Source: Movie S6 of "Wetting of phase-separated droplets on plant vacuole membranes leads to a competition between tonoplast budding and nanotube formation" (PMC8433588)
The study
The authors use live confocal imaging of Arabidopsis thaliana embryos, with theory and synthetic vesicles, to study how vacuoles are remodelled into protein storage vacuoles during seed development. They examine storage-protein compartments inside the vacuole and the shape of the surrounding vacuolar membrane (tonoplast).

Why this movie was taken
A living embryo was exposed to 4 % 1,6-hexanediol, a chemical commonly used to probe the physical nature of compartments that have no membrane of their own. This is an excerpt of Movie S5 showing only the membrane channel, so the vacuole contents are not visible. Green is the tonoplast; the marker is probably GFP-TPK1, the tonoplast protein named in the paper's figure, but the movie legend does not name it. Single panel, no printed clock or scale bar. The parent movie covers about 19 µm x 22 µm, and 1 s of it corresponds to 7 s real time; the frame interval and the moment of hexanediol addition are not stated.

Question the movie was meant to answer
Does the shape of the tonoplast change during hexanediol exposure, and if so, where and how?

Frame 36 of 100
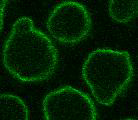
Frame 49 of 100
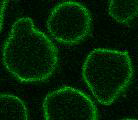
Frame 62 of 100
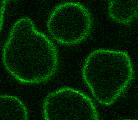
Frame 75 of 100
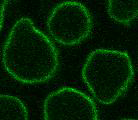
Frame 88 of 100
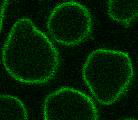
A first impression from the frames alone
A rounded bulge becomes a sharp, lasting corner as its droplet goes. Seen: the tonoplast has a small rounded bulge here in frames 1-20. By about frames 32-49 it is a pointed corner at the end of an almost straight edge, and a corner is still there at frame 100, though it softens at times. The notes place the loss of this bulge's droplet near frame 40 in the parent recording. Established: with the droplet's pull gone, bending elasticity alone should broaden a tip, because sharp corners cost bending energy. Inference: something else may hold the corner, such as a point attachment to cytoskeleton, ER or a neighbouring organelle, or a patch of tonoplast whose lipids or proteins give it lasting curvature. Such a holder could also have helped place the bulge originally, so droplets may not be the only shape-setters. The notes mention the taper and corner but do not stress that local curvature seems to rise as the droplet is lost.

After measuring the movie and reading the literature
One dissolving droplet leaves a lasting vacuole corner
At one of five places in a single recording where a protein droplet dissolved inside a plant vacuole, the rounded bulge turned into a sharper corner that lasted at least 55 frames and grew brighter, although it slowly opened, and what caused this was not tested.

What could not be tested comes first: there is one focal plane, no marker for anything outside the vacuole, no stated frame interval and no second dissolution recording. The cause of the corner is therefore open.

In this embryo, storage-protein droplets sit in bulges of the vacuole membrane, and hexanediol dissolves them. The authors report that the membrane ridges disappear. The first reader saw one bulge turn into a corner instead. At the upper-right of the right vacuole, the droplet shrinks from about 5.5 pixels in radius and is gone by frames 41-44. The curvature of the outer membrane edge rises from 0.18 to 0.35 per pixel, then falls to 0.26 by the end. Synthetic shapes show that the method responds correctly and that the peak is at the resolution limit. So the sharpening of the tip and its survival for at least 55 frames are seen.

Other measurements limit this. The total bend at the corner falls from 99 to 56 degrees, so the corner is opening all along. A trace of the membrane centre, which cuts the corner, shows no rise. Up to frame 40, a bulge fitted to a shrinking droplet is expected to get narrower.

I then measured five droplet sites with the same code. Lasting sharpening occurred at one of five. Two others, both on the left vacuole, sharpened slightly before smoothing out. After droplet loss, curvature fell by 27% at the corner, 27% at the left upper bulge over the same frames, and 37% at the left lower bulge over a similar span. That went against my earlier view that the corner relaxes unusually slowly. The total bend did fall less at the corner (12% against 27% at the left upper bulge).

The one feature that stays odd is brightness. The corner's membrane signal rises from 0.90 to 1.33 times the adjoining edge while the corner opens; simple bending predicts about 1.16 to 1.20, falling as it opens. The left lower bulge brightened too, but only for a time.

I judge ordinary wetting geometry followed by slow relaxation most likely, at about 70%. Gathered leftover membrane, an external anchor, or an out-of-plane structure remain possible. The paper itself lists cytoskeletal linkages, cytosol viscoelasticity and oil bodies as constraints, but its two figures and supplement do not show this corner. The other movies show droplets forming, fusing or re-forming, so they cannot test it. I found no paper describing such a remnant, but one corner in one recording is weak evidence. Z-stacks after dissolution, covering many small bulges, would decide.

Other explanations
(a) Leftover bulge or nanotube membrane gathered at the tip: ~12%. For: local green rises while the angle opens. Against: about half of the excess is what a bend gives; lasting at 1 of 5 sites.
(b) External holder (actin, ER, oil body, neighbour), the first reader's idea: ~8%. For: turning changes little after frame 50. Against: similar curvature decay at two other sites, the tip drifts ~1-2 px and opens, nothing is visible in contact; hexanediol altered actin and microtubules in yeast.
(c) Focal-plane ridge or out-of-plane organelle adding green: ~8%, and could be part of any other explanation. For: one plane only. Against: adjoining edges keep steady brightness to ~frame 90.
(d) Tonoplast patch with lasting curvature: ~2%. Against: marker rises while curvature falls.
(e) Noise, scan jolt or compression alone: <2%, given bootstraps and averages.

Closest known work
Nearest: PMC8433588 (opened; source). Same recording, reports ridges going. Left as new: one corner sharpens before relaxing, and brightens.
PMC9965763 (passages opened; review): droplets make apparent membrane kinks that must be smooth at nanoscale. Differs: droplet present in the passages read.
PMC11214096 (passages opened): nanotubes become double-membrane sheets at droplet interfaces in synthetic vesicles. Differs: synthetic, droplet retained.
PMC6801981 (passages opened): NET4A concentrates at constricted or curved tonoplast in Arabidopsis roots. Differs: no droplets.
PMC10376917 (passages opened): 5% hexanediol changed yeast actin and microtubules, not vacuole appearance.
Searches 18-21, 29-31 and 35 found no paper on tonoplast corners outliving a dissolved droplet.

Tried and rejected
Withdrawn from my first draft: 'the other bulges became smoother' throughout and 'the corner relaxes more slowly'; a check shows two of the four others sharpened slightly first and decayed at a similar rate in curvature. Radial ridge tracing cut the corner and leaked onto a neighbour; its area, perimeter and lower-lobe values are discarded, but its lack of a rise is reported. Box-window values at other sites were redone with masks. Mask failures not used: lower lobe 91-100 and corner rim ratio 1.82 at 91-100, bottom apex all bins, last two lower-lobe values. Bottom-lobe window is cut by the image edge, so weak. S7 and S3 curvature sat on a window edge or was unstable; not used. S4 viewed: no dissolution. No elastic relaxation time was computed, as the frame interval is not stated.

